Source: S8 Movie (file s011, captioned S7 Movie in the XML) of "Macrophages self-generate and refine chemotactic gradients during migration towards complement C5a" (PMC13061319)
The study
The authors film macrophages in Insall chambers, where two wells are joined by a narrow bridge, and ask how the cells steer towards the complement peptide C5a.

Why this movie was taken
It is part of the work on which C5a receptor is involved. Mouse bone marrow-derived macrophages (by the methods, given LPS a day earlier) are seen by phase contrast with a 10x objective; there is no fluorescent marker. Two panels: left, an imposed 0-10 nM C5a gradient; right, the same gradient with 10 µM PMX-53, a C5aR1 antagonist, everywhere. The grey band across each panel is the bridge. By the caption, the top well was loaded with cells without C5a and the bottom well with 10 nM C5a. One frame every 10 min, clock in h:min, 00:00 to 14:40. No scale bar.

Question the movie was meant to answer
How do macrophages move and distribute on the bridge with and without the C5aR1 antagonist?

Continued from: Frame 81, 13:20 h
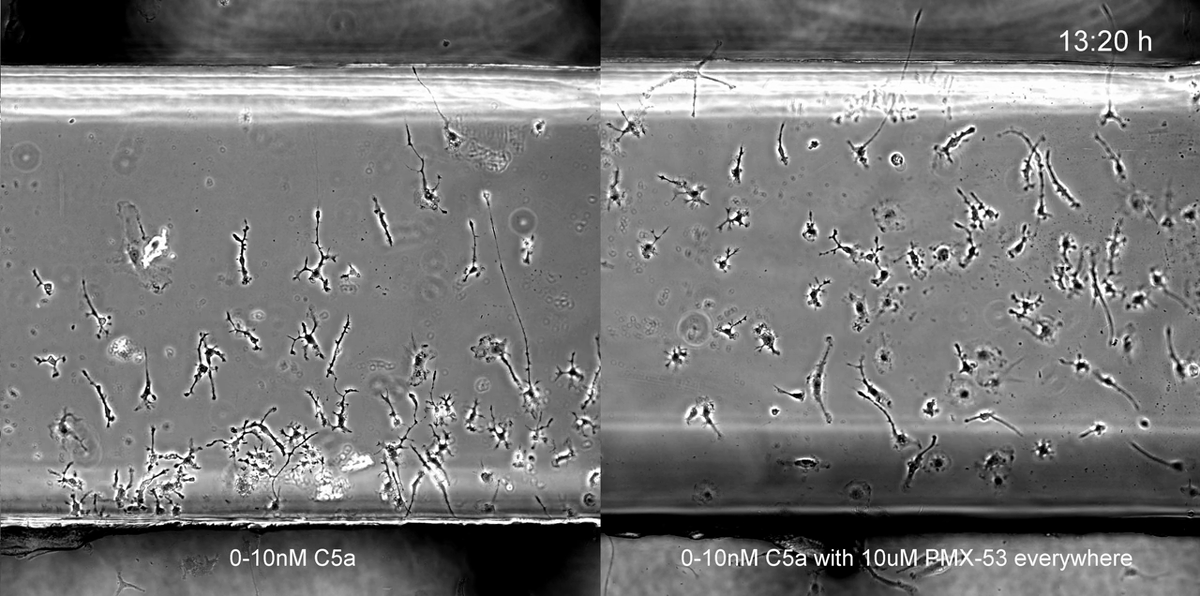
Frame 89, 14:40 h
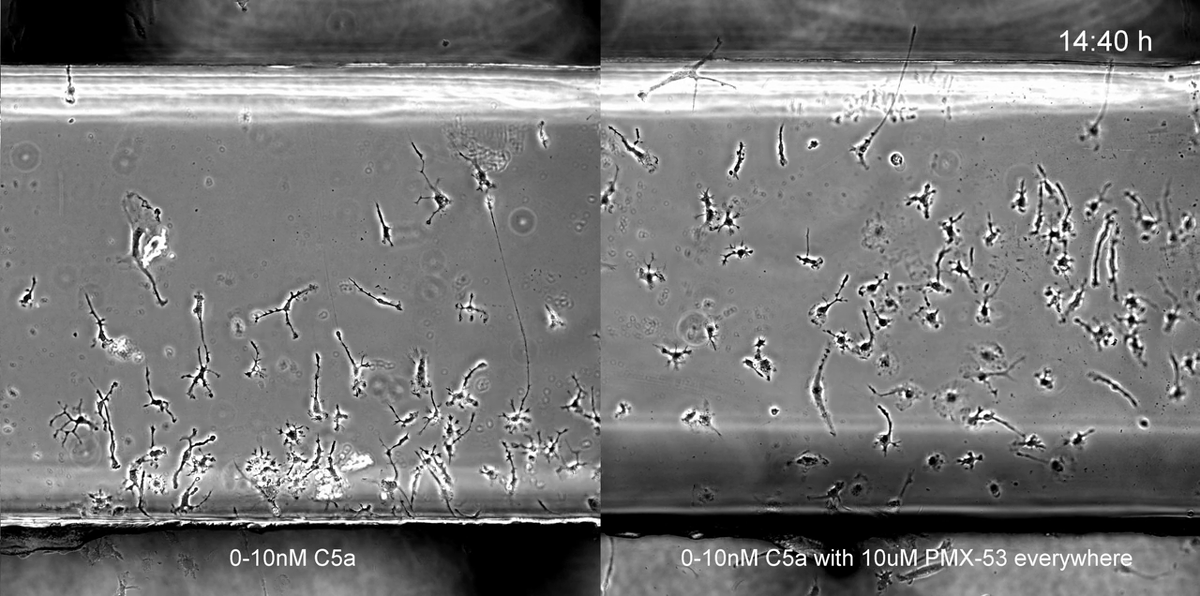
Macrophages without antagonist still travel toward C5a behind the band, so C5a there is probably not exhausted: diffusion may refill it as the band moves on. A branched straggler advances steadily behind a broad front, trailing a fine fibre, and another macrophage enters from the cell well by 14:30. The splayed cell at the band's rear withdraws its outward-facing lamella and rebuilds a front toward C5a. Steering remains imperfect: one straggler turns across the gradient and branches into three arms, a compact cell elongates sideways, and the stalled spindle barely moves.

Against the C5a side, the left-flank pile loosens as cells rearrange, while spiky cells stay crowded on the granular patch. Packing is therefore dynamic, though cells leaving into the C5a well cannot be followed.

In PMX-53, the loose row keeps moving toward C5a and breaks into clusters and parallel spindles near mid-bridge, while the strip beside the cell well thins; treated cells now drift toward C5a about twice as fast as earlier. They still form no accumulation against the C5a side. Blocking C5aR1 therefore delays and weakens collective steering here rather than abolishing it, while basal motility persists. Whether the late drift uses leftover C5aR1 signalling, another receptor or a different cue cannot be told, and the movie does not show how the band shapes its gradient.

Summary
Macrophages steer by turning C5a receptor signalling into biased actin protrusion while contraction retracts the rear. Here, both populations begin scattered (00:00). By 00:40–01:40 cells in both panels complete crawling cycles, some toward C5a and some away, so basal motility does not need the receptor. Without antagonist, cells near the loaded well advance from about 03:30, then form a band by 05:20 that reaches mid-bridge by 07:10, leaving few cells behind. By 10:50 it packs into the C5a-ward third; by 13:20–14:40 it breaks into clusters there, while stragglers still advance. Cells ahead of the band move less coherently. This resembles an attractant gradient sharpened by the cells' own consumption, but C5a was not imaged. With PMX-53, cells extend, fork, reverse and crawl throughout, and show no advancing band while the untreated band crosses the bridge. From about 12:30, however, a loose row forms on the cell-well side and drifts toward C5a, reaching about mid-bridge by 14:40. C5aR1 signalling therefore seems to supply prompt, shared direction rather than the capacity to move, and its blockade here delays and weakens that direction rather than removing it.

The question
Without antagonist, macrophages move collectively toward C5a and accumulate on that side. With PMX-53 they stay motile, with frame-to-frame displacements only about 4–16% smaller, but between 03:30 and 10:50 their mean drift toward C5a is less than half the untreated value and they form no band. The movie answers this clearly for distribution up to about 11:00: compare 00:00, where both are scattered, with 07:10 and 10:50. After that the answer changes: treated cells leave the cell-well edge as a sparse row, though they never reach the compact accumulation seen without antagonist. These values come from automatic detection, so small differences in speed are uncertain, and inward spreading from the loaded well may contribute to the drift. The movie does not show whether another receptor, including C5aR2, can guide these cells. One field per condition, without C5aR1-null cells, leaves off-target effects and replicate variation open.

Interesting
1. PMX-53-treated macrophages form a late row that moves toward C5a (about 12:30–14:40). In the longer version of this recording (S8 Movie) they continue toward that side until 21:50. PMX-53 is a full C5aR1 antagonist of nanomolar potency (PMC4141665), so under-dosing at 10 µM seems unlikely, but the peptide may be lost over hours, or C5aR2 or another cue may act. I am confident of the movement, unsure of the cause. Renewing the antagonist, C5aR1-null cells and a treated no-C5a control would test this.

2. Some macrophages behind the untreated band keep pace with it or advance later (05:20–14:40), although two spindles barely move. In Dictyostelium, cells behind a self-made wave lose direction (PMC4794234), so C5a here may be replenished by diffusion from the well, or these cells may respond to smaller differences. Confident of the movement, unsure of the cause. Fluorescent C5a and tracking at different cell densities would test this.

3. Some cells ahead of the band stall or cross the gradient, and several flatten (07:10–10:50). High receptor occupancy may reduce directional contrast, though crowding or cell differences could explain it. Moderately sure of the behaviour. Lower C5a doses and sparse cells, with a Rac or actin reporter, would separate these.

